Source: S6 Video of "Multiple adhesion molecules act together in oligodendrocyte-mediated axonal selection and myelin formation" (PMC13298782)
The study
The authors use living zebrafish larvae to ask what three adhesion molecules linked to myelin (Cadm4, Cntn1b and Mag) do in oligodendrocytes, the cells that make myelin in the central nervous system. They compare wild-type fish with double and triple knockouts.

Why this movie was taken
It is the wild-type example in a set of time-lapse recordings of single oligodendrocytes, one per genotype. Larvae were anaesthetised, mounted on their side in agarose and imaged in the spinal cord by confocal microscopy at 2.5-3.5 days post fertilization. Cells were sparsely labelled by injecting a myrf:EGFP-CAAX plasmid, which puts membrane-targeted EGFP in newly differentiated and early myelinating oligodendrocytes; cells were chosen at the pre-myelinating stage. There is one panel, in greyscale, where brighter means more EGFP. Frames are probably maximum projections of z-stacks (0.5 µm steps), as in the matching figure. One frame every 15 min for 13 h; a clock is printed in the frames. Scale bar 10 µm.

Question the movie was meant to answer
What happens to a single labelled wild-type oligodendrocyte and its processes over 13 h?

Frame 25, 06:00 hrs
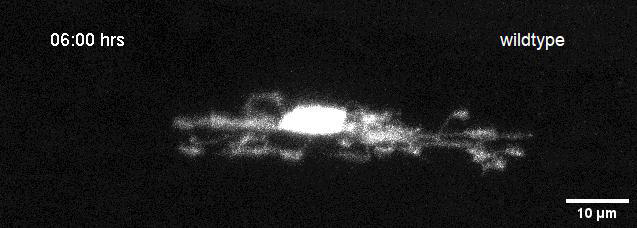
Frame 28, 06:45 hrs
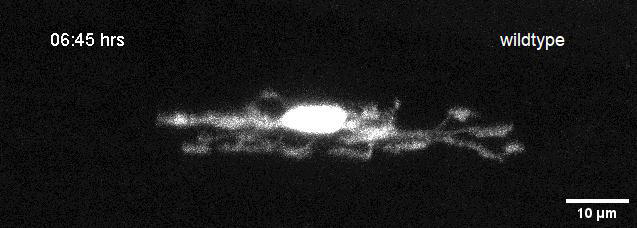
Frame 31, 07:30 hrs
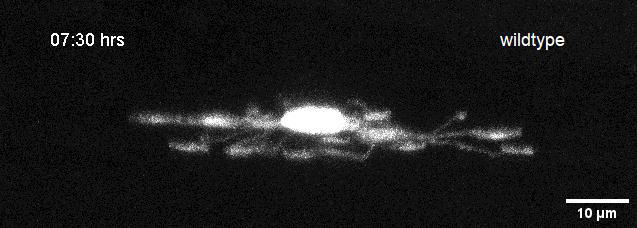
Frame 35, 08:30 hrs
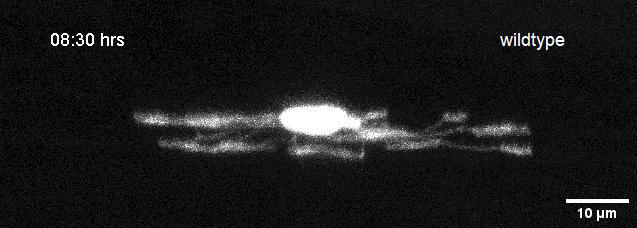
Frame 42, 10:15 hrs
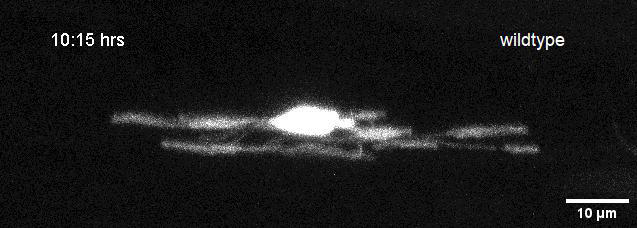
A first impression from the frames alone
Two nascent segments appear to merge into one strip joined to the cell by a stalk at each end, after which one stalk is lost. At 06:15-07:00 two separate short patches lie beneath the soma; the one on the longer-arm side has a fine stalk at its far edge. The gap closes from 07:15 to 07:30. By 08:30-09:15 there is one even strip about 12 µm long with a stalk near each end, like an open box. By 10:00 only the longer-arm-side stalk is clear. This could be fusion of two sister ensheathments on one axon, leaving one sheath with two supply lines and then pruning of the spare. The notes mention only 'fine links'. Fusion of same-cell sheaths would bear on how sheath number is set and on how unlikely double myelination of one axon by one cell is avoided. Overlap of two segments on adjacent axons could look the same in projection.

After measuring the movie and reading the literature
Two young myelin patches close their gap
In one cell, two short myelin patches beneath the cell body lengthen until no gap is visible, but they stay sideways-offset, so they look more like two sheaths sliding past each other on neighbouring nerve fibres than two sheaths fusing, which this flattened movie cannot settle.

What would decide this, a z-stack, an axon label or a membrane-exchange test, is not available, so the cause is untested. What follows concerns one event in one wild-type cell.

The sequence is real. Between 05:30 and 07:00 the signal between two patches beneath the soma is 9-18% of the weaker patch; by 07:30-07:45 it is 55-57%, and the gap does not reopen. A right-end link is seen in most frames until late. A left-end link stands out from a no-stalk control only around 07:45-09:15, and after 10:00 it is no better than the control. Before contact the left patch seemed to be linked at its right end, not its left, so the open box is not simply two patches each keeping its first stalk.

Fusion on one straight axon predicts that the patches share a line. Their axes miss each other by more than 3.4 pixels (0.5 µm) in 27 of 27 frames before and after closure. A strip that is single by eye, in another movie, does so in 1 of 15; a site in wild-type S2 that visibly becomes two parallel strips does so in 18 of 19 (or 14 of 19 with a shifted window). Against me, another strip of the main cell does so in 6-7 of 13, so the offset is not specific to two sheaths. Late on, the former gap is broader (10.7-11.9 px) than the strip beside it (about 8 px), and averaged late frames fit two lines about 1 µm apart. Also against me, single frames favour two lines in only 5 of 12 at best, rarely just after closure, and sometimes outside the gap. The S2 overlap fires in every frame fitted.

The two-stalk stage followed by loss of a stalk was seen in 0 of 4 other movies. Gap closure was seen in 1 of 4 (two sites in S2), and at a second site in this cell; one S2 site is clear overlap that keeps both stalks.

My best explanation is sister sheaths extending past each other on neighbouring axons (about 60%). Fusion is about 22%: a curved axon in a wide labelled tube could mimic the offset and double line.

The paper's passages, Fig 2 and Fig 3A do not report it; Fig 3A skips the closure, and the reviewer responses gave nothing. Cuffs joining into one sheath were filmed in culture in 2012 (PMC3267745), and repeated ensheathment of one axon by one zebrafish cell is known (PMC10198724). Only the in vivo two-link stage would be new, and this movie does not establish it.

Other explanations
1) End-to-end fusion on one axon, then pruning of the spare link, about 22%. For: dip does not return; strip looks continuous; link at each end for about 1.5 h. Against: offset in 27 of 27 frames, late broadening, the left patch's early link at its other end, and an overlap look-alike in S2. Untested: membrane exchange, depth. 2) One sheath replaces the other, about 8%. For: left link undetectable after about frame 41. Against: no frame shows the left patch shrinking while the gap is open. 3) Two patches abut on one axon with an unresolved gap, about 7%. For: below resolution. Against: same offset. 4) The left link belongs to the neighbouring lower-left strip and passes over, about 3% as sole explanation but compatible with all others. For: at frame 40 the line lies at x 276, toward that neighbour.

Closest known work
Nearest: PMC3267745 (opened by word search): in shiverer cultures membrane cuffs extended, joined after about 2 h and became one continuous sheath by about 13 h (cuffs seen in 1 video). Same: short cuffs joining into one sheath. Differs: culture, presumptive axon, source cell uncertain, no stalk loss. What would be left as new is only the in vivo two-link stage and later loss of a link, not established here. PMC10198724 (opened): zebrafish OLs ensheath the same axon domain 2-3 times before stabilising; differs: repeated gain and loss, no fusion in passages read. PMC13676743 (opened): volume EM of two internodes on one axon from one OL by separate processes; differs: static, rat cortex. PMC5102443 (abstract only): optic nerve OLs never seen to myelinate the same axon more than once, which weighs against the same-axon reading. PMC6805957 (abstract only): myelin growing over myelinated fibres in mutants; different.

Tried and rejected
Additive brightness as overlap test: invalid in a maximum projection. Per-frame two-line fits: detect the S2 overlap but only suggestive here, with some hits outside the gap. A check single-strip controls at S7 x 445, 495 and 505 were discarded because the automatic guide jumped to other strips (y 122 and 135-136), leaving one valid single-strip control. Whole-strip kymograph: too coarse. Lower-left strip of the main cell (gap at x about 208, frames 26-32, bridged by 33-35) shows a vertical step by eye. Second S2 site (x 230-300) closes, shows a step at frames 34 and 37, and later favours two lines at x 270 in 8 of 9 frames and at x 285 in 4 of 9. An extra folder, other9, was not opened by me as a paper movie; one frame was compared with the main movie and it was not used.

